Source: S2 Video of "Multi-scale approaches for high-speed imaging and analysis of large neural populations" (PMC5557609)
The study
The authors develop computational methods to extract the activity of single neurons from calcium imaging videos, using constrained non-negative matrix factorization (CNMF), and test what happens when the video's spatial resolution is lowered.

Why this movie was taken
It is the mouse two-photon example. Spontaneous activity was recorded through a cranial window in visual cortex of an isoflurane-anaesthetised transgenic mouse expressing the calcium sensor GCaMP6s (green, brighter when calcium rises). The recording was 350 × 350 µm, 512 × 512 pixels, 20 frames per second, 100 s; no clock is printed, and how much of it the movie covers is not stated. Upper row: raw data, CNMF reconstruction (denoised), residual. Lower row: data averaged in software over 16 × 16 pixel blocks, high-resolution reconstruction from those data using previously identified cell shapes, residual. In residuals, green is positive and blue negative. White outlines mark identified regions (neurons or activity hotspots).

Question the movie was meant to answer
How do the reconstructions from full-resolution and low-resolution data compare with the raw recording and with each other, and what is left in the residuals?

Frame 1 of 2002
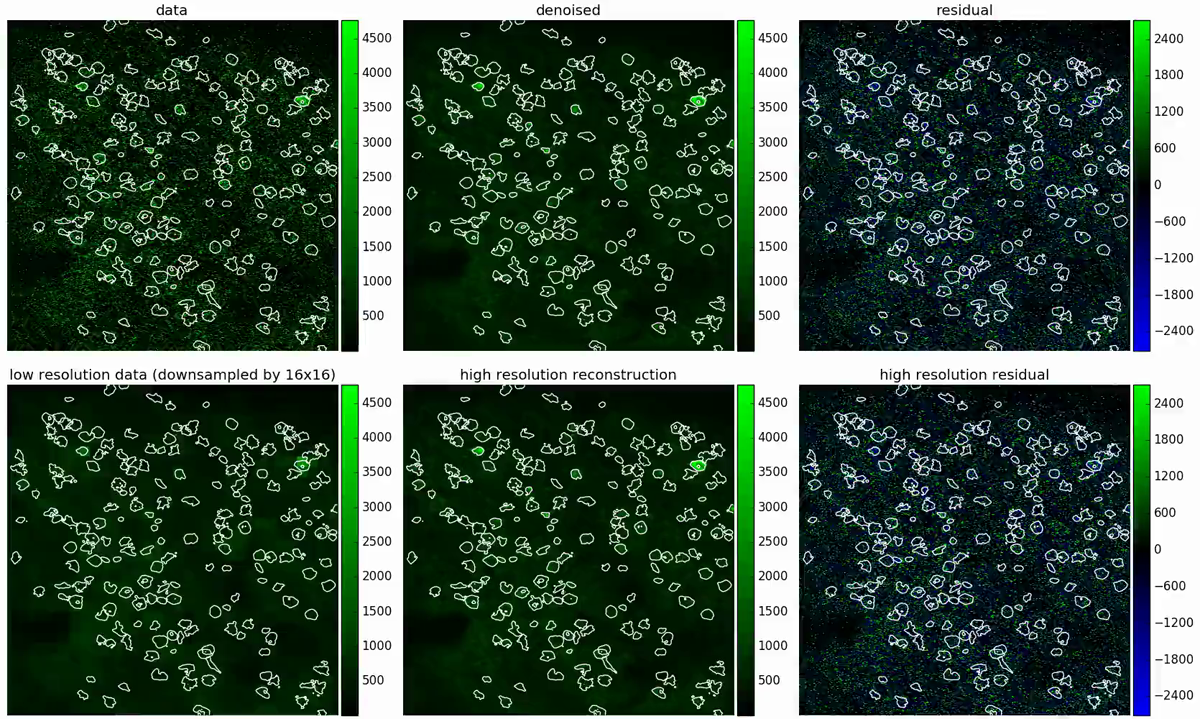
The outlined parts are neurons and smaller activity hotspots, probably pieces of dendrite or axon, in a thin optical plane of mouse visual cortex. Between them lies neuropil, the mesh of fine processes whose pooled GCaMP6s signal makes the diffuse background. When a neuron spikes, voltage-gated channels admit calcium, which binds GCaMP6s and brightens it. In other work this sensor rises over roughly a hundred milliseconds or more and, in transgenic mouse cortex, loses half its signal in about 0.4 to 0.5 s on average (PMC4177405), so each flash is a slow trace of brief firing. Under isoflurane, cortical activity is typically reduced and often comes in bursts. The test is whether known cell shapes let each neuron's activity be recovered after 16 × 16 averaging blends neighbours together.

At this moment most neurons are near baseline calcium. One cell near the edge of the field is strongly elevated and another on the opposite side more moderately, probably from recent firing. Both appear in both reconstructions, although block averaging has smeared the stronger one beyond its outline. The dark patch free of outlined cells is probably a blood vessel or its shadow. Both residuals are mostly fine speckle, as expected from photon and detector noise, but the two elevated cells carry a negative tint in both, so each model slightly overestimates them here whatever the resolution.

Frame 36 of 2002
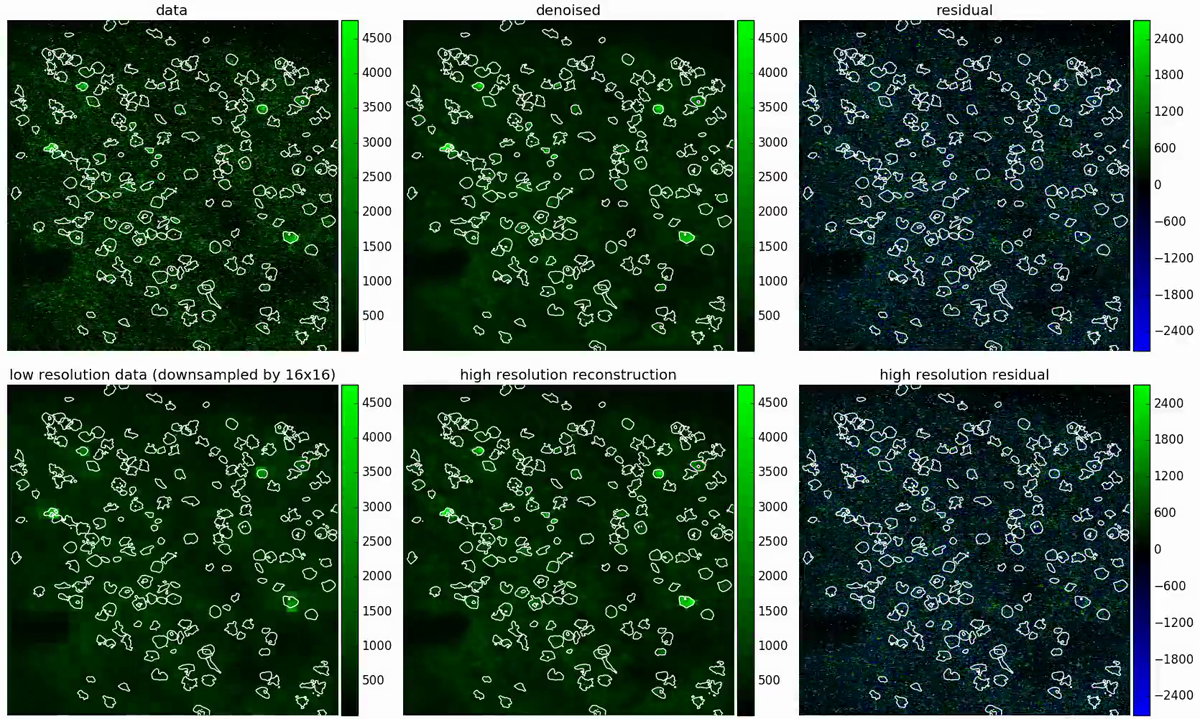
Three neurons that were at or close to baseline calcium have just fired almost together. Their GCaMP6s signal is low at frame 30 and strong by frame 36, about 0.3 s later if each movie frame is one recording frame, as 2002 frames for 100 s at 20 per second suggests. They lie roughly 140 to 270 µm apart. The neuropil brightens across the field rather than around these cells, and it had already been climbing for about a second before they fired. Neuropil under light anaesthesia is known to fluctuate coherently over at least 200 µm (PMC5519560), so a shared burst of synaptic input, typical of isoflurane anaesthesia, is a likelier cause than coincidence, though one event cannot prove it.

Meanwhile the neuron that was strongest at the start fades gradually over most of the interval, as expected when spiking stops and calcium is pumped out and unbinds from the slow sensor. The moderately active cell stays elevated, probably through repeated firing.

Averaging spreads the new signals into surrounding tissue, but known cell shapes let the reconstruction return them to the same three neurons. Neither residual holds an obvious strong transient.

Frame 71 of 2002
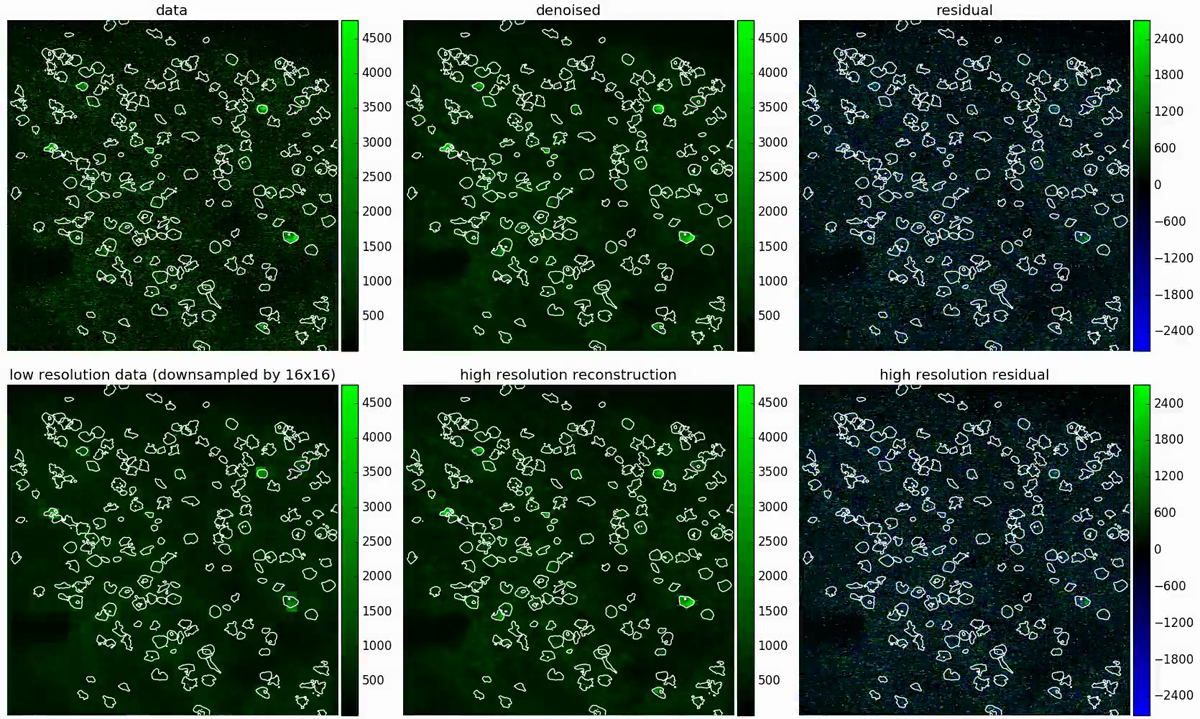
The burst recruits late neurons and then winds down, with its three leading cells fading almost together. The brightest of the three reaches the top of the intensity scale by frame 42; the other two climb until about frame 49, and all three stay high until about frame 61, then fall side by side to roughly three quarters of their peaks by frame 71. More spikes probably followed the first volley, since a single brief volley should already be decaying, although the brightest cell's plateau is partly clipped by the display. A fourth neuron, about 100 µm from the brightest, and a fifth about 200 µm away near the probable vessel become visible by frames 48 to 53, roughly 0.6 s after the others. They may have been recruited late by the same network event or fired independently.

The neuropil peaks around frame 45 and has lost most of its rise by frame 71, suggesting that pooled activity in local axons and dendrites has fallen.

Fine strands radiate from the brightest neuron in the raw data at frame 41, probably its dendrites filling with calcium. A short-lived positive patch at the end of one, some 40 µm out, appears in both residuals, so the cell shapes miss these processes at either resolution. The reconstruction from block-averaged data otherwise follows the lingering signals and the late neurons as the full-resolution one does.

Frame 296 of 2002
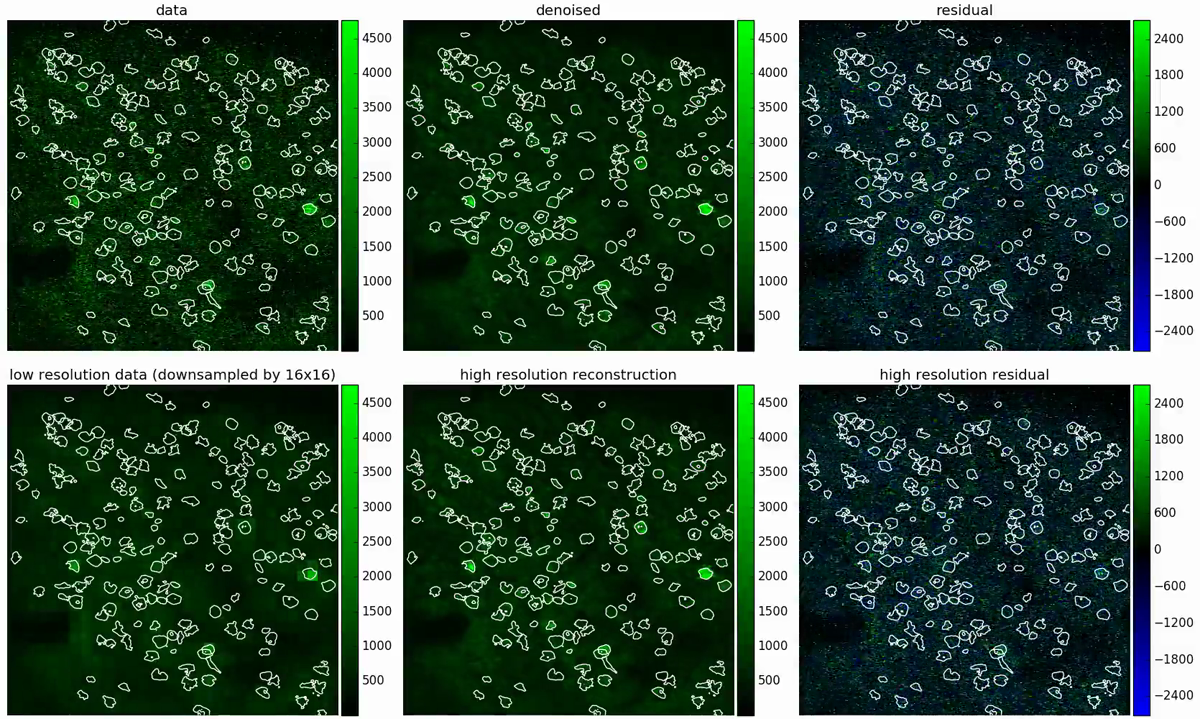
The network has passed through a mostly quiet period and entered a second burst, this time led by different neurons. By frame 109, about 2 s on, the first group has fallen to about a quarter of its peak or less, as GCaMP6s decay predicts once firing stops. Only weak or small events follow: two cells flicker modestly near frame 125, and a few small hotspots light near frame 237, probably single processes or brief firing.

The first of the new neurons starts to rise by frame 273 and the strongest by frame 277, while the neuropil is still near its resting level. The neuropil then climbs across the whole field from about frame 285, most strongly beside the probable vessel, and at least three further neurons join with it by frame 297. In all, at least four neurons spread over about 250 µm light up, while the first burst's leading cells stay dim. A few cells therefore fire some half a second before pooled input becomes visible, and the rest are recruited as it rises, which strengthens the case for shared input. Isoflurane commonly produces such silence and bursting; each burst probably recruits only some cells, depending on their inputs and excitability.

Averaging spreads the strongest neuron's signal into a block, but both reconstructions return it to that cell and agree on the others, including one whose outline overlaps an elongated process. Neither residual retains a strong cell-shaped transient.

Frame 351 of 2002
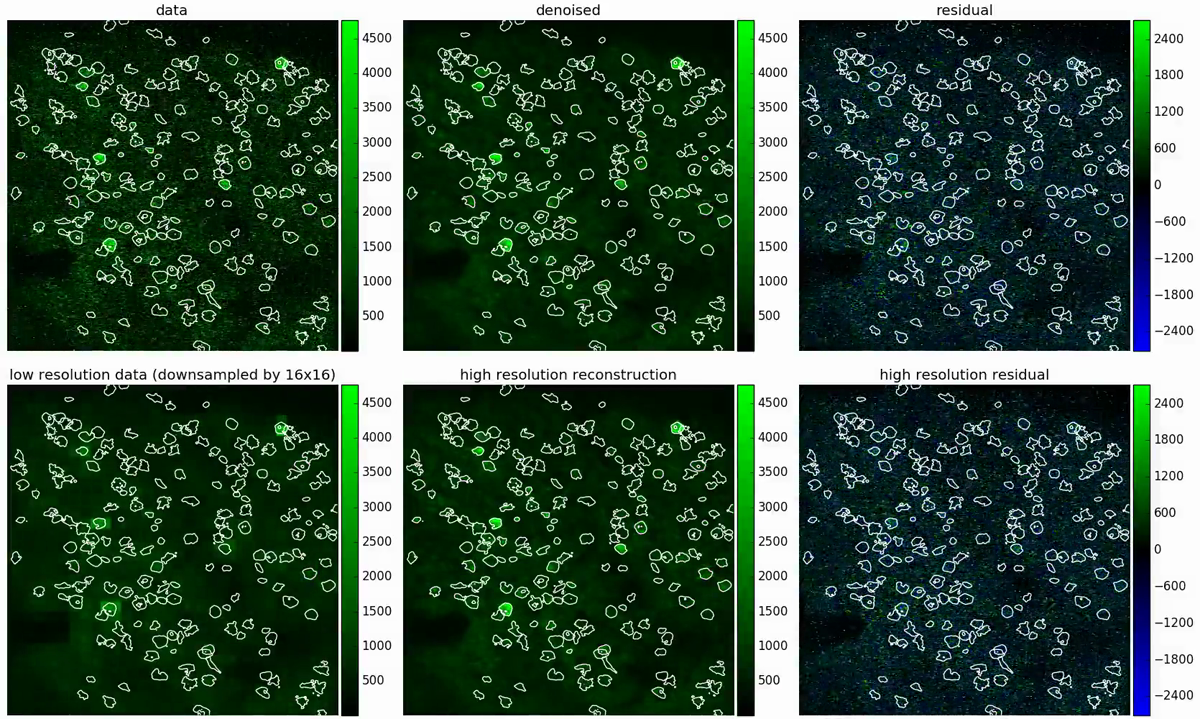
The second burst passes its lead to other cells while the whole network stays active. The strongest neuron dims over about 1 s, consistent with calcium clearance and unbinding from GCaMP6s. As it fades, at least one close neighbour brightens moderately and then fades too, and other cells first light near frame 301, so the burst has a trailing edge rather than a single end.

A new group then starts in sequence. Two neurons about 215 µm apart begin to rise by frame 333 and are stronger by frame 342; a third, roughly 90 µm from one of them, becomes strong only by frame 351. The neuropil does not rise again with them, but it has not gone back to rest either. It peaks near frame 305 and at frame 351 still keeps roughly three quarters of its rise, about as bright beside the probable vessel as at frame 296. The staggered neurons are therefore probably late recruits of one long active period, each reaching threshold at its own time, although independent firing remains possible.

Averaging surrounds the new cells with halos, yet both reconstructions return the signals to the same outlines. A weaker fourth neuron looks slightly brighter in the low-resolution reconstruction, perhaps through imperfect separation from neighbours.

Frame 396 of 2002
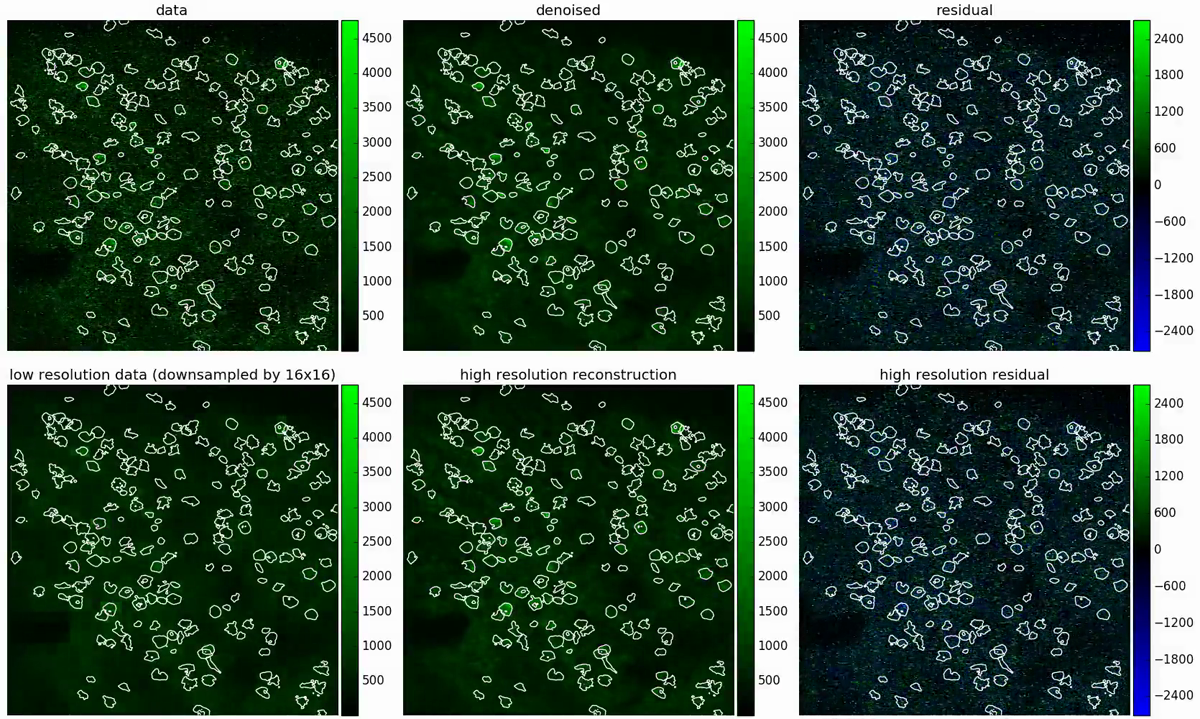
The staggered group now falls quiet and the network's active period ebbs with it. The two neurons that started first also dim first: one is clearly weaker by frame 359, 0.4 s on, and its distant partner declines more gradually. The third, last of the three to join, stays strong through about frame 373 before falling by frame 389. Its plateau, longer than its neighbour's, probably reflects further spikes before calcium clearance and unbinding from GCaMP6s took over. One more neuron, far from these, fires briefly: it is at baseline at frame 353, strong by frame 361 and weak again by frame 389.

The neuropil falls by about half over these 2.25 s but stays above its level before the burst, so pooled input is receding rather than gone. The spread in timing fits recruitment during a slowly ebbing drive better than a single sharp volley. A few other cells and small processes remain modestly elevated.

As the signals fade, their block-shaped halos shrink too, and both reconstructions follow the same order of decline. The last neuron has a faint negative tint in both residuals, so both models slightly overestimate its remaining signal; averaging is not the cause.

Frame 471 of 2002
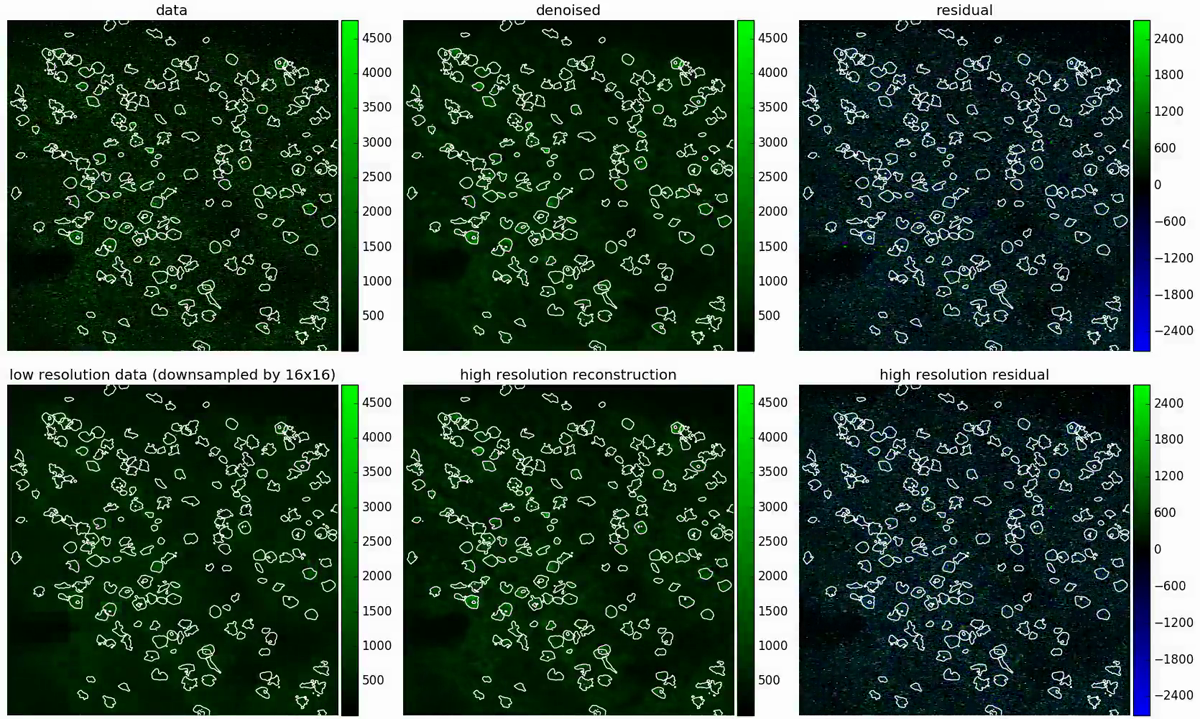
The active period has a last flicker before the network falls quiet. A neuron near the edge of the field, the same one that was strongest at frame 296, is low at frame 409 but strongly elevated by frame 421. It stays bright at frame 433 and dims by frame 446, by which time at least three other neurons are strong: one close to the probable vessel, one about 280 µm away that was already modestly active, and one in a crowded cluster at another edge. Small hotspots light with them. Their starts fall within about half a second, and the neuropil, which had been ebbing, pauses at a shallow shoulder before dropping to its resting level by frame 471. Weak shared input at the tail of the burst is therefore plausible, though chance overlap cannot be excluded. The cells fade at different rates, with the vessel-side and cluster cells keeping clear signals, as expected from calcium clearance and slow GCaMP6s unbinding.

Both reconstructions recover the strong transients despite block-shaped halos. Weakly active outlines agree less well: some small hotspots are brighter in the low-resolution version and others dimmer, probably because averaging makes small shapes harder to separate from their surroundings. Neither residual keeps a strong cell-shaped transient.

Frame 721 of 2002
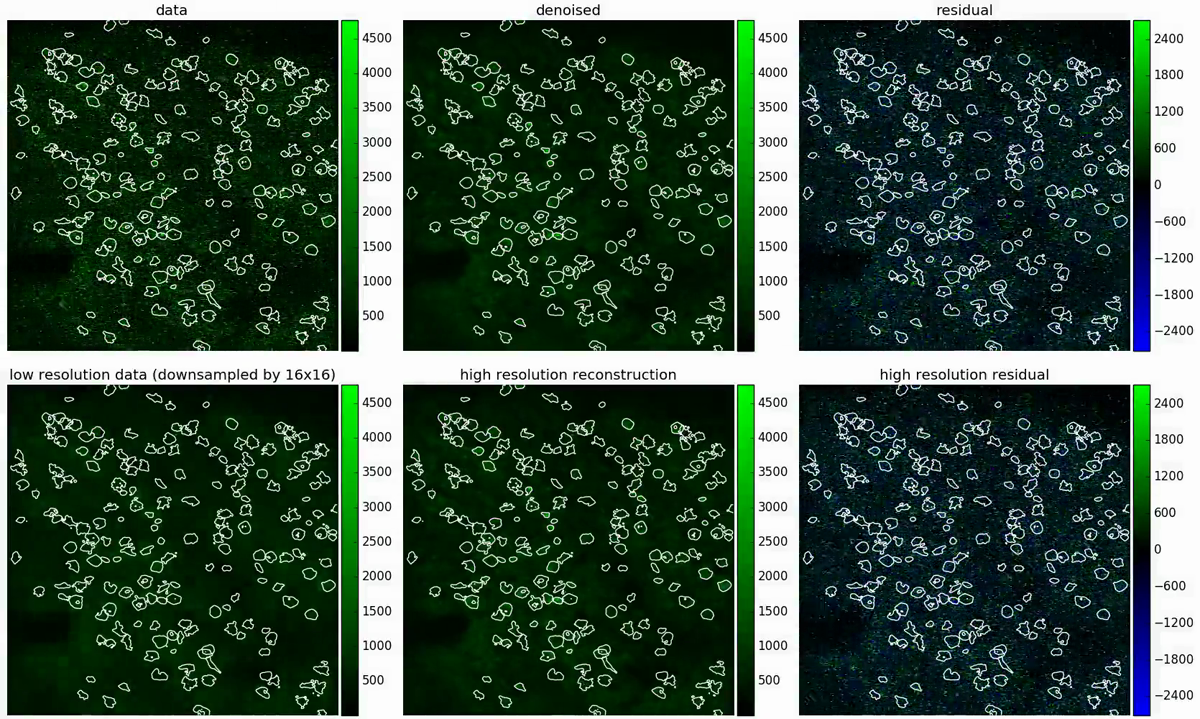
The network stays in a sparse regime for about 12.5 s, with single neurons or small groups firing at different times. The vessel-side neuron loses its leftover signal, as expected once its firing stops. One cell in a crowded cluster is elevated at frame 554, about equally in both reconstructions; an isolated neuron follows by frame 596. At frame 638 the strongest transient of the interval appears in a third neuron, about 140 µm from the second, together with a small region some 120 µm away. Both fall by frame 679, the neuron faster than the small region, consistent with GCaMP6s decay over about 2 s.

The neuropil stays far below its burst level, so weak local input or independent firing is more likely than a network-wide burst.

Both reconstructions recover the strong neuron and its smaller partner. By frame 721 the isolated neuron is back near baseline and equally dim in both versions. Neither residual keeps a clear strong transient.

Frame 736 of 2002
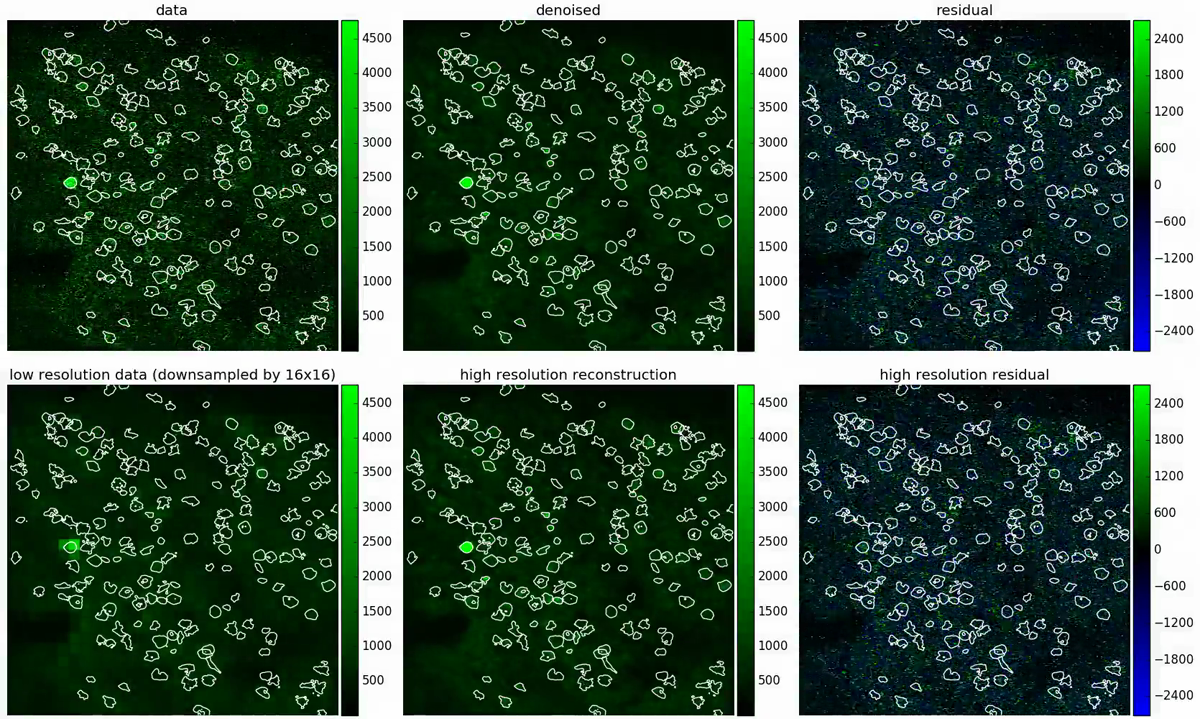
A single neuron fires abruptly as a brief wave of input crosses the network. It is at baseline calcium at frame 725 and barely above it at frame 729, reaches the top of the intensity scale by frame 733, about 0.2 s later, and is still there at frame 736. Such a large, steep rise in a slow sensor suggests a tight burst of spikes, although spike number cannot be read directly, partly because the display clips. A second neuron about 220 µm away starts to brighten by frame 733 but stays much weaker, so it probably fired fewer spikes. A small region about 40 µm from the first neuron lights at frame 737 at the latest and may be a process.

The neuropil brightens at the same time in every part of the field, by about a third of the rise seen in the large bursts. Shared input is therefore likely, though most outlined cells stay quiet. Part of this signal remains as positive patches in both residuals, one of them about 40 µm from the second neuron and outside any outline, probably local neuropil activity that the smooth background model misses, and therefore not a loss caused by averaging. Despite the block-shaped halo, both reconstructions confine the strong transient to the same neuron.

